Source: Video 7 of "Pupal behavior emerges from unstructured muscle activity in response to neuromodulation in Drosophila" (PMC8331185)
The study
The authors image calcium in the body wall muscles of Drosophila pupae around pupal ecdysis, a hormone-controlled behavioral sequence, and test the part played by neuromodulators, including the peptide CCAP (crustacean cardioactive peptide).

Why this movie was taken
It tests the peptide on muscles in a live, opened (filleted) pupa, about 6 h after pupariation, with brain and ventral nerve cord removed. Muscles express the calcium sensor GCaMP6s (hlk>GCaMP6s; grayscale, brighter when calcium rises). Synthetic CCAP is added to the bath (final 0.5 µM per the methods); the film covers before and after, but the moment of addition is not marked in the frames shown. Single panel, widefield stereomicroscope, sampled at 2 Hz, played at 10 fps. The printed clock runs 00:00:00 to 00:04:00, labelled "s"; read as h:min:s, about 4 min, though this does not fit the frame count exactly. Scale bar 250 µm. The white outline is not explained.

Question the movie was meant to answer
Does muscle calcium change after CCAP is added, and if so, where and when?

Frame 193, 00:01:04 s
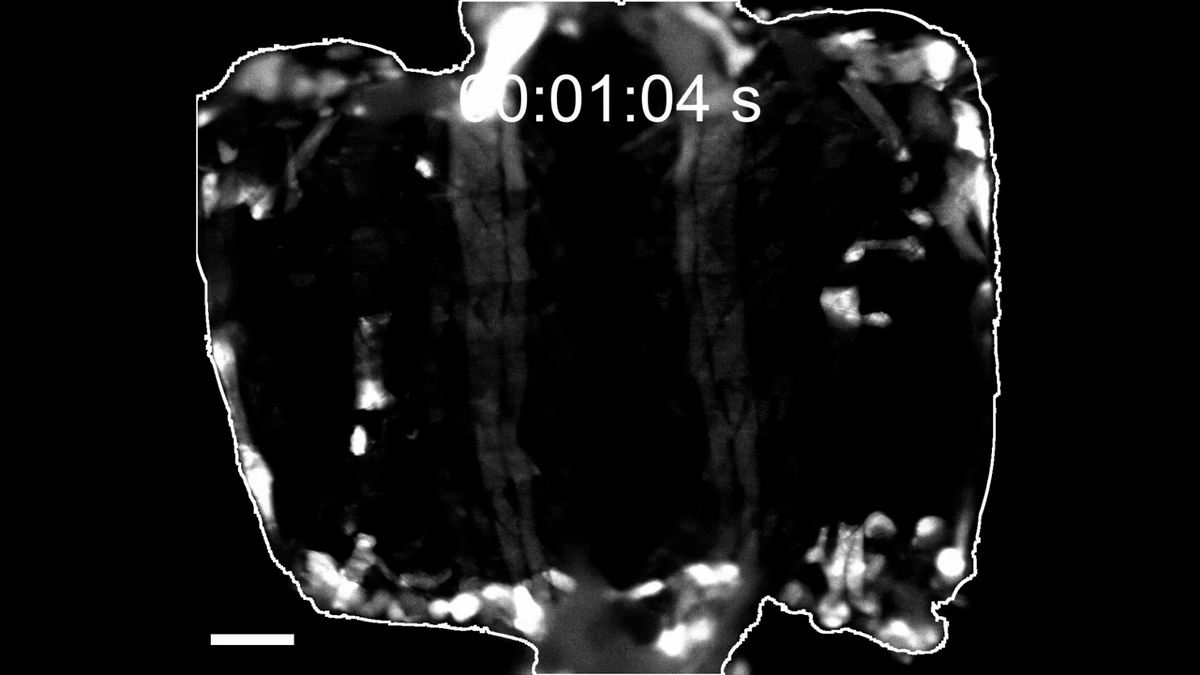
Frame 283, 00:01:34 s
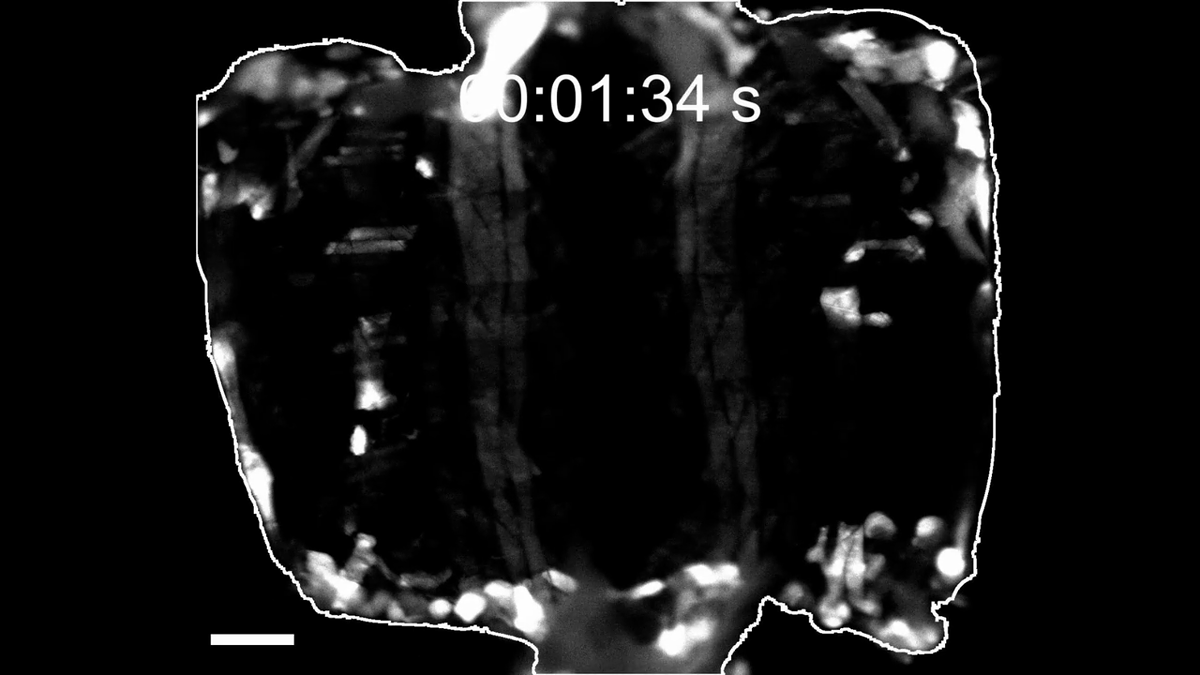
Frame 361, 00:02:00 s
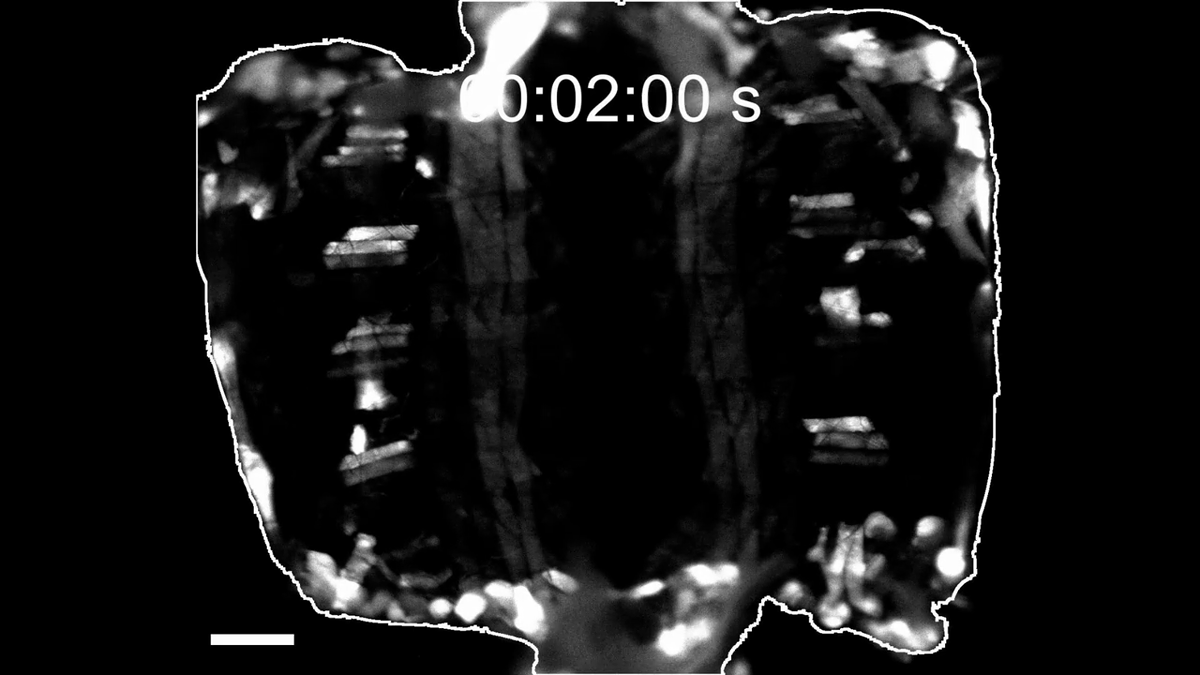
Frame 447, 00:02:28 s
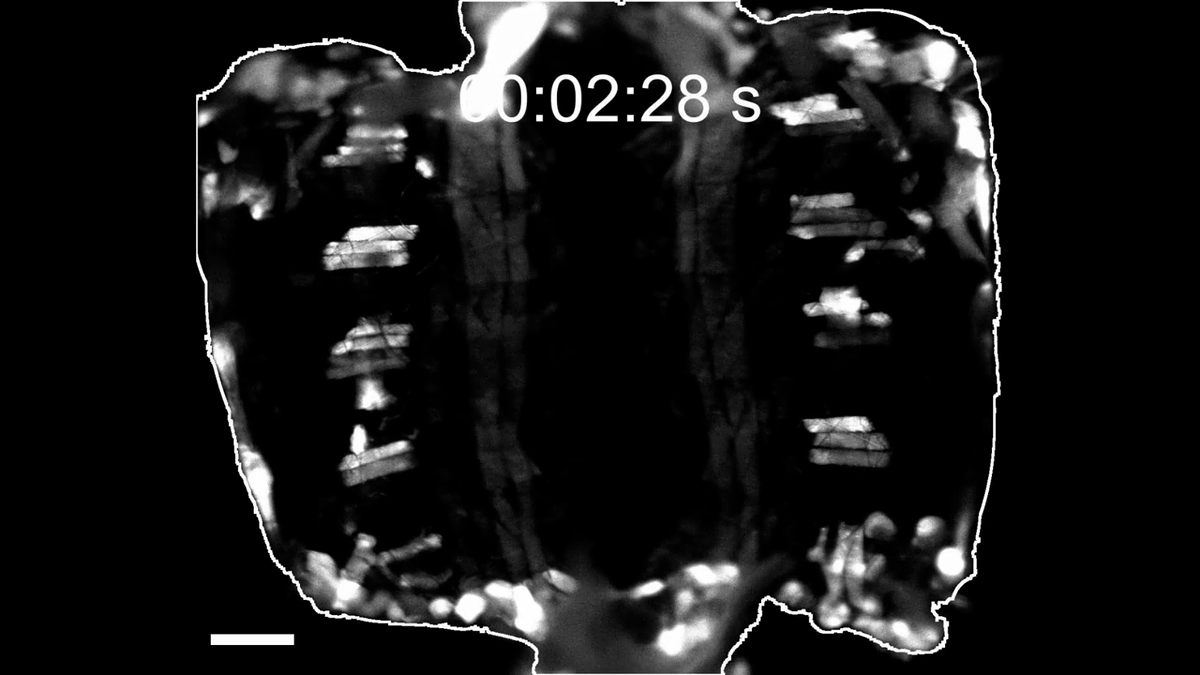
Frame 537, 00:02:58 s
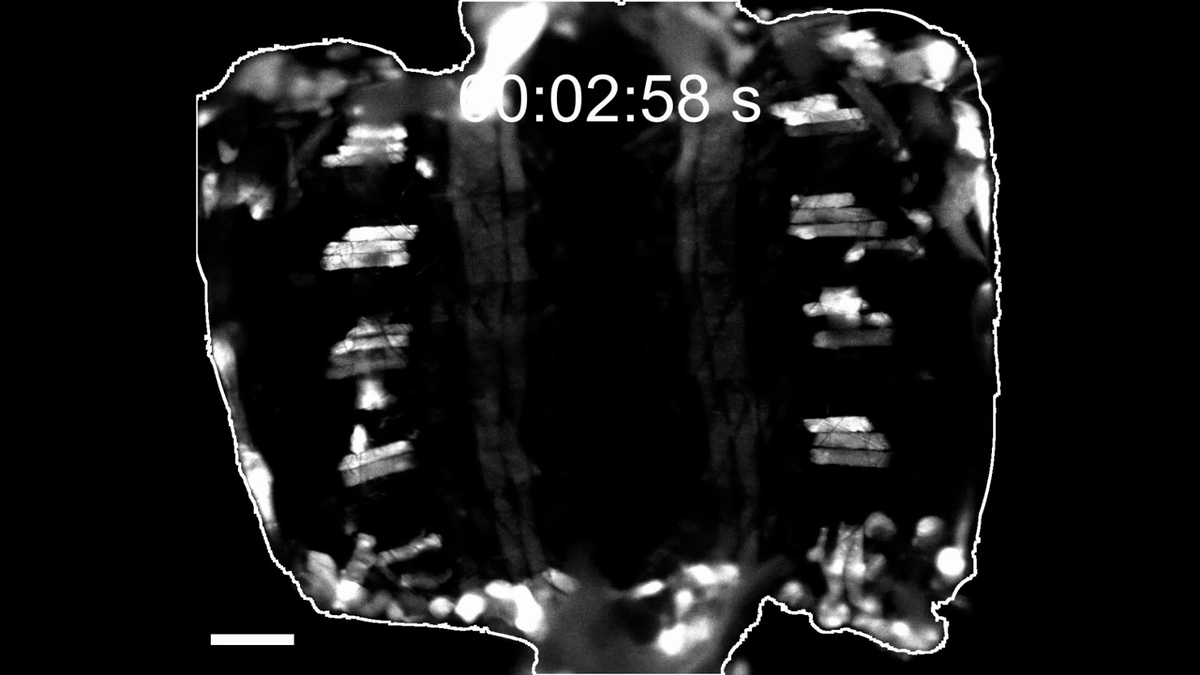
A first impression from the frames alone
Position within the group may predict recruitment: a front fiber often leads and the hindmost is often late. Seen: the foremost fiber is visible first or is brightest in the slower flank's second group (about 1:34 to 1:42) and posterior group (about 1:49 to 1:56). Hindmost fibers of the leading flank's second and third groups and the slower flank's third group fill in tens of seconds later. The order is not strict: the middle fiber of the slower flank's second group is also late, and the leading flank's first two visible fibers in that group rise nearly together. Inference: a repeated rank would point to intrinsic identity of each lateral transverse muscle (receptor level, innervation, sensor level) rather than random thresholds. The notes report the stagger but not a possible positional rule.

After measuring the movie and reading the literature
Front muscle of each trio switches on abruptly
In one opened fly pupa given the peptide CCAP, the front muscle in each of eight side-muscle groups rose in calcium more abruptly than the muscles behind it, which mostly brightened slowly; whether this reflects the muscle's identity is untested.

This rests on one movie of one animal. No other movie shows CCAP on an opened pupa, so repetition could not be tested.

After CCAP, groups of transverse muscles light up on both flanks. The first reader suspected that the front muscle of a group leads and the hindmost lags. That holds in part. At half of its final brightness the front muscle is first in seven of eight groups, though two of these are near ties and the right first group is an exception. At 5-10% of the final level it is first in only three of eight, because neighbours often start a faint, slow rise earlier. The rear order ties or reverses in some groups. A strict rank is not supported.

The shape of the response repeats better. The front muscle has the steepest rise in all eight groups, and seven of eight then dip; none of the sixteen other strips reaches the same step or dip. The result survives moving the measuring strips and adjusting for final brightness. The jump ends sharply at the muscle edge, and the picture neither shifts nor brightens as a whole.

Several measurements cut the other way. The front muscle is also the brightest in six of eight groups, brighter strips rise earlier, and brighter front strips step more. An isolated posterior muscle, L5, steps and dips just as strongly, so the abrupt shape does not belong to front muscles alone. Two second muscles share a smaller step. The right first group is weak. Some baselines are clipped and some plateaus saturate.

By position the front muscle is probably M21, with M22 and M23 behind; this is inferred. The paper shows that these three respond and scores all as receptor-positive, but plots them pooled. By eye, its Fig 10B has weaker driver label in M21, which does not favour a simple receptor-dose rule. The reported lack of receptor in their motor neurons weakens, but does not remove, an effect through cut nerve endings.

I favour a muscle-identity difference in how calcium enters, at about even odds or slightly less. Its mechanism, such as a voltage-triggered calcium jump, is untested. In intact pupae, order within the trio is mixed and the paper's sequence similarity is moderate.

My searches found no per-muscle CCAP timing in print. The decisive test is to split the paper's 7-10 existing raw recordings by muscle, then repeat with nerve release blocked and receptor and sensor level measured per muscle.

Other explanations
1. Leftover nerve terminals, transmitter release from cut axons, about 15%. For: abrupt shape, L1a and L2a step together at 309. Against: paper says motor neurons to these muscles lack CCAP-R. Untested.
2. Sensor level, saturation or display offset, about 15%. For: front is brightest in 6/8; brighter strips rise earlier; front step correlates with brightness. Against: in L3 and R1 a brighter neighbour steps less; L1 neighbour of equal plateau (206 vs 207) ramps; adjusted permutation still p 0.0002. GCaMP nonlinearity could sharpen a ramp but not readily give a dip.
3. More receptor in the front muscle, about 10%. Against: Fig 10B driver label looks dimmer in M21 than in M22/M23 (by eye, one image). Driver GFP need not equal receptor protein.
4. Peptide access, exposure or stretch of the front fiber, about 10%. Not testable here.
5. Chance or selection in one animal, about 5%.

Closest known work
Nearest: PMC8331185 (source, opened). Same muscles, peptide and preparation, pooled response only; new here is the per-muscle difference in rise shape and half-time. PMC4980426 (opened in passages): transverse and longitudinal motor pools fire in sequence with similar excitability, and MN-LT1/LT2 share most input; neurons, not peptide responses of muscles. PMC13615696 (opened in passages): T21-T23 inactive in larval rolling. PMC13722416 (opened, title and reference passages only): receptor composition depends on muscle identity; no transverse muscle found. PMC7573238 (abstract only): L-type channel in larval muscle calcium. Muscle-selective FMRFamide responses in larvae are a lead from memory; checks did not find that work.

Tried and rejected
Strict front-to-back rank (hind order ties or reverses). Low-threshold onset (front first 3/8 at 5-10%). Exclusive step in front fibers (L5 also steps; L2b, L4b partly). Blur from neighbour. Frame shift, global brightness step or large length change. Resting brightness as predictor of half-time (rho -0.22, p 0.29). Plateau brightness as full explanation. Seconds: the clock may not match 2 Hz sampling, so frame order is used. Checks returned nothing usable and were redone.

